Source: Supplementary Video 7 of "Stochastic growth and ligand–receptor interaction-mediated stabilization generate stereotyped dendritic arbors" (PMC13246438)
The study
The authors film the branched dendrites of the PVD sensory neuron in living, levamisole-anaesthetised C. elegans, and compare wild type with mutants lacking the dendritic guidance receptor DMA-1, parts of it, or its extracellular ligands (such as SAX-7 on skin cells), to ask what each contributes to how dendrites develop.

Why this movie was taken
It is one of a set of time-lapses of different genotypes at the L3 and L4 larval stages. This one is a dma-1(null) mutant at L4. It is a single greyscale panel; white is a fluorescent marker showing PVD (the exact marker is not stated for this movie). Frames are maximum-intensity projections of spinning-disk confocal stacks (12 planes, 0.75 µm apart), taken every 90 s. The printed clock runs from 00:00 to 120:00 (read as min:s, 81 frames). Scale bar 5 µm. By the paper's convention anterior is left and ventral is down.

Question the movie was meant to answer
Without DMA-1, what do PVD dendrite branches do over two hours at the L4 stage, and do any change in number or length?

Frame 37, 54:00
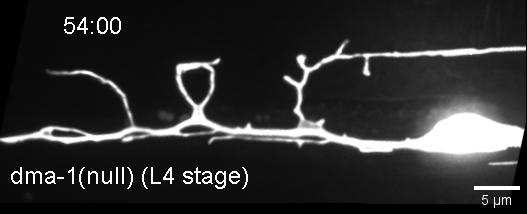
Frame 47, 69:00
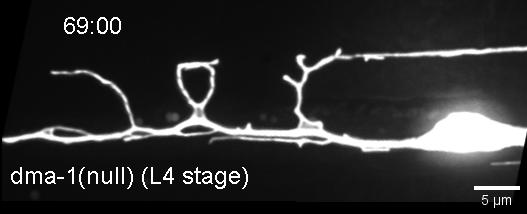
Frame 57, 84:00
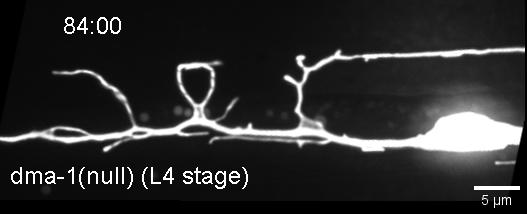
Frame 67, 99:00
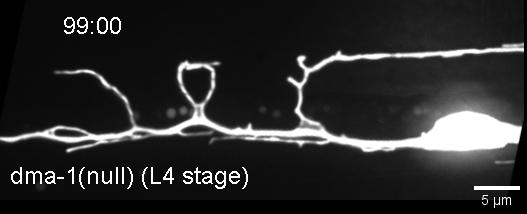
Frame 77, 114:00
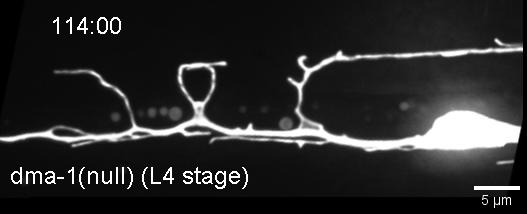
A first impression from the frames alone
Dim web-like sheets fill the bases of the loop and the branched dendrite and last for about an hour. The frames show a translucent filling at the branched dendrite's base from about 51:00–54:00 and at the loop's neck by 69:00, both still present at 120:00. Before this the branched dendrite's base carried short stubs and a low twig, which was gone by 45:00. It is inferred that membrane from lost twigs is held as a lamella, or that missing DMA-1 signalling favours sheets over filopodia. Unlike the quickly resorbed triangle ventral to the soma, these webs persist. Out-of-focus neurites or a fluorescent body behind the junction could look similar; a round body does sit next to the branched dendrite's base late on.

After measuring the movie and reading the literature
Junction webs were there from the start
In one filmed worm neuron lacking DMA-1, a broad branch base that seems to acquire a dim web midway was already filled in the first frames, and probably looks translucent later because fading fluorescence drops below display white.

What cannot be tested comes first: these are single animals per genotype, projected in depth and clipped at white, so neither flatness of the webs nor dependence on DMA-1 can be judged.

The first reader saw translucent fillings at the foot of the branched dendrite and in the loop's neck, dated them to 51-54 and 69 minutes, and suggested stored membrane from lost twigs or a sheet bias without DMA-1. The fillings are real at 2 of 3 dorsal junctions, but the timing is wrong and the story built on it fails.

The branched base is filled from the first frame. It looks white because the display is clipped, but grey texture already shows in frames 2-4 and 13-18, while twig and stub are still there. In all 81 frames no pixel in its middle falls to background, and its area does not grow. The same measure does catch a short-lived ventral flange tripling in area, so it can see a sheet form.

What changes is brightness. Stem, loop arms and two other neurites fade by 27-38%. A direct test multiplied late frames by the measured fade and clipped them: the web returned to its early appearance (mean 235 in both; 49% against 44% of pixels near white). Short dips follow a separate ventral neurite, as focus drift would give, but not the stem.

Evidence against: that ventral neurite, 1 of 6 references, does not fade, and measured against it the web dims to 0.62, so real thinning of an existing plate is possible. The neck fits less well, keeping more signal than the arms and narrowing from 15 to 11 pixels; it may be two closely apposed arms.

Neither of the two retractions, near 43:30 and 54:00, was followed by added area or normalised brightness (0 of 2). The round body does not explain the web, and blur between neurites cannot fill the base, because a narrow gap beside it is much darker (64 against 163).

Plates appear in 2 of 5 other movies, dma-1(null) L3 and, small, dma-1(ΔLRR) L4; elsewhere thick junctions stay clipped.

The passages and figures checked count branches and lengths and do not mention webs. Lamellipodia-like swellings are already known in PVD (PMC8290545), in a model where DMA-1 promotes them, opposite to the suggested bias. The likely answer for the base is an ordinary broad junction unmasked by fading.

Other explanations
1) New lamella from lost twigs (about 4%): predicts area or normalised brightness rising after twig loss; 0 of 2 events did so, and the base was filled while the twig was long.
2) Real thinning of an existing plate, without new membrane (about 12%): supported by the ventral-neurite ratio (0.62), not by stem or loop arms (1.22, 1.07, 0.97 in the last block).
3) Missing DMA-1 favours sheets over filopodia (about 5%): plates recur in dma-1(null) L3, but a small one is in ΔLRR. Needs counts per junction in several unclipped animals per genotype; could not be run.
4) Separate neurites blurred together (base about 5%; neck about 35%): the adjacent gap, about 5 px wide, falls to a median of 64 against 163 in the web, so blur alone does not fill the base. The neck has two peaks about 7 px apart with a floor of 142-151 and stays ambiguous.
5) Out-of-focus round body (below 3%): a round body is at the right corner in frames 53-60 and one is left of the stem in 75-81, while the web stays.
The figures overlap and are judgements, not a partition.

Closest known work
Nearest opened: PMC8290545 (keyword passages). PVD dendrites form local width increases, 'swellings', likened to lamellipodia, before filopodia; unc-34 mutants keep persistent lamellipodia-like swellings; myr-GFP, 90 s imaging. Same: broad membrane areas in PVD persisting without filopodia. Differs: growing dendrites and tips, WRC/Ena genetics; its model has DMA-1 recruiting the WRC, so losing DMA-1 should reduce swellings, against the proposed sheet bias. Left as new: only that one broad base stays filled for two hours without DMA-1, which one animal cannot tie to genotype.
PMC9524629 (keyword passages): cites ectopic lamellipodia-like protrusions on neuronal cell bodies in sax-1 mutants, not branch bases.
PMC6362286 (abstract only): ER networks at PVD branch points; organelle, not membrane shape.
PMC8321406 (abstract only): PVD junction geometry; no webs in the opening shown.
PMC8714070 (abstract only): lamellipodia-derived branches collapse soon in mouse neurons; different cell and question.

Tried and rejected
Round body behind the junction. Blurred gap between neurites at the base. Membrane gain after twig loss, 0 of 2 events. First reference boxes were misplaced and redone (replaced by). Using the ventral neurite as fade reference goes against bleaching and is reported, not discarded. Wild-type comparison: 1 animal, thin junctions with small filled triangles, soma-side junctions clipped. lect-2 enlarged at 8 time points: no clear plate. Literature search found nothing nearer than PVD swellings.

